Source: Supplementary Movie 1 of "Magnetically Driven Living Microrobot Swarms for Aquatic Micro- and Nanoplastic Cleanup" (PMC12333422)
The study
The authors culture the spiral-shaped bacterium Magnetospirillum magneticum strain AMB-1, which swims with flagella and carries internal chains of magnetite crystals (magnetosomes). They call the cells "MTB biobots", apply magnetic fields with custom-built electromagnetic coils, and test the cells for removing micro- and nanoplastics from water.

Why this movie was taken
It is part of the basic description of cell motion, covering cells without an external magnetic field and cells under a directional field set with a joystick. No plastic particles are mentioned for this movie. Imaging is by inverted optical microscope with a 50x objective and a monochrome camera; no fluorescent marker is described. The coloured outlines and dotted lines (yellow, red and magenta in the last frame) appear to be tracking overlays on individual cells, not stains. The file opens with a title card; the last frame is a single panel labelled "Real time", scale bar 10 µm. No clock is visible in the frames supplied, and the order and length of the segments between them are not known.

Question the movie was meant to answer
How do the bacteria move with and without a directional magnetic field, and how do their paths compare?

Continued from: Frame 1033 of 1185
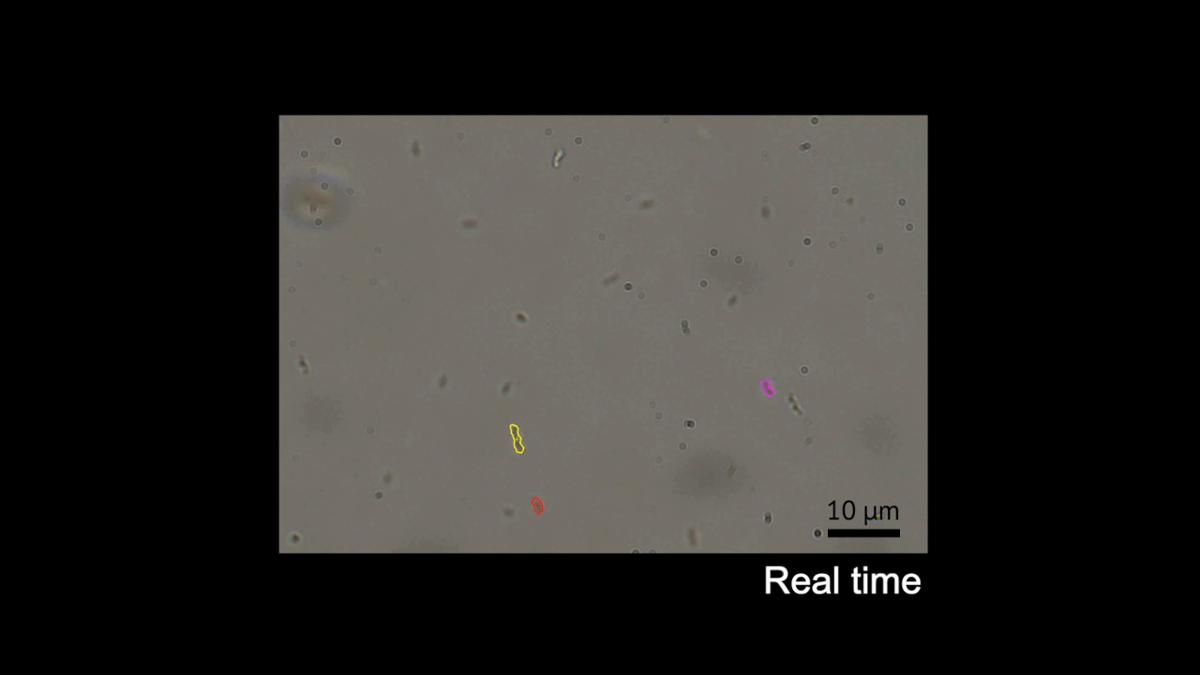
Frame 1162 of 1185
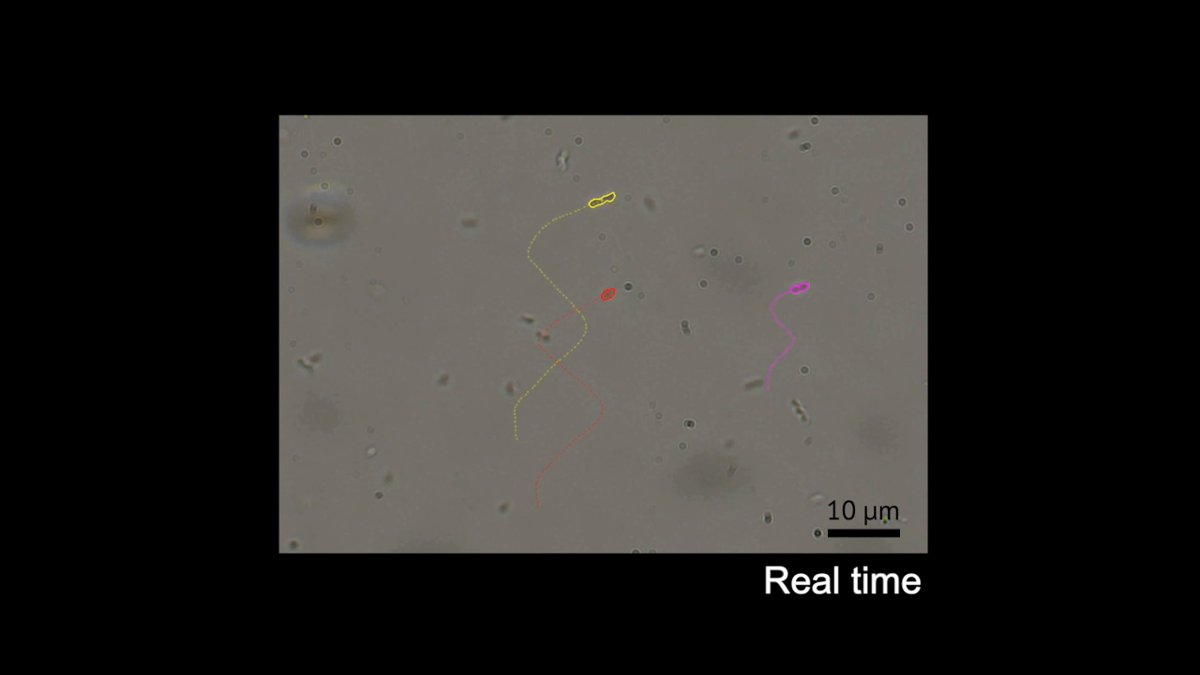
The AMB-1 cells now steer: all three tracked cells pass one bend of about 45° and then two near right-angle corners in step, turning their bodies with their paths as they swim on. This is the missing evidence that torque on the magnetosome chains rotates the whole body while flagella push. At least three untracked cells turn at the same corners, so it is not selection.

The field seems to set when they turn, and each cell's thrust how far it goes between turns. The long cell and one short cell swim at about 19-20 µm/s, the other short cell at only about 8 (assuming 30 frames per second), giving legs near 13-15 µm versus 5. All three pass the second corner within about 0.1 s of one another and take roughly 0.4 s over it, whatever their length or speed. They therefore probably follow a field turned gradually by the joystick.

Not every cell goes with the group. An untracked cell first swims opposite to it, at about 13 µm/s along the same axis. Another runs opposite on the middle leg and with the group after the next corner, perhaps a motor reversal. The wavy cell beside one track neither travels nor rotates at any corner, so it is probably attached rather than merely unpowered, since a free magnetic cell should still turn.

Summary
AMB-1 combines two independent systems: flagella provide thrust, and torque on the magnetosome chain turns the body. Times assume 30 frames per second. Without an applied field (about 6-11 s), many cells stay put while swimmers go in all directions on short paths at about 5-33 µm/s, mostly 10-20. Under the rightward field (moving at about 16-19 s), tracked and at least six untracked cells run nearly straight along the arrow at about 10-28 µm/s, with one crossing it. Under the leftward field (24-29 s), most cells swim left at about 29-34 µm/s by that clip's bar, but two swim right, against the arrow, and two cross at 40-50°. In the zigzag (34-39 s), three tracked and several untracked cells curve through corners together, their bodies turning with their paths.

The same pattern of small round and paired bodies recurs at the same image positions in all three guided clips while real particles differ, so these are marks in the optics or camera. They neither exclude flow nor represent unaligned cells. Opposed headings, differing speeds, body rotation and stationary wavy cells still argue for swimming.

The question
The movie answers this fairly well. Without a field, headings are scattered and paths bend gently (frames 175-334). Under a field most cells share an axis and a heading (488-577 and 713-880) and turn together when steered (1093-1161). Followed unsteered paths are only 7-16 µm, so straightness can be compared only roughly: about 8° of turn per 4 µm against 2-4° in tracked guided cells, part of it measurement error. Nothing shows the field adding thrust. The recurring marks have the same size in the rightward and leftward clips while their scale bars differ by about a fifth, so speeds should not be compared between clips; on the rightward scale the leftward cells would swim at about 23-27 µm/s. No single cell is seen before and after a field is switched on or reversed.

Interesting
Turning seems independent of swimming speed and body length. The slow zigzag cell (about 8 µm/s) draws a smaller copy of the paths of cells at 19-20 µm/s, and all three turn within about 0.1 s of one another, so the field probably sets turn timing and thrust sets leg length. I am fairly confident, from three cells. Rotating the field progressively faster, then measuring each cell's magnetosome chain by electron microscopy, would show when torque fails to keep up.

Most followed cells share a travel direction, but a minority go against it: two in the leftward clip and one early in the zigzag, and another zigzag cell appears to switch sense at a corner. Cultured AMB-1 is reported to swim both ways along field lines (PMC11293504) without a fixed polarity (PMC10016748), so torque seems to set the axis while the motors, or an oppositely magnetized chain, set the sense. The majority heading could still mean a polar bias, perhaps tied to oxygen. Confidence is moderate for the opposed travel and low for its cause. Tracking every cell through abrupt field reversals at controlled oxygen would test it.

A wavy cell in the leftward clip swims 40-50° off the field at a speed similar to the others. It may carry a weak or unevenly inherited chain, or be touching the glass. Confidence is low. Measuring alignment against field strength, with a non-magnetic mutant as control, would help.

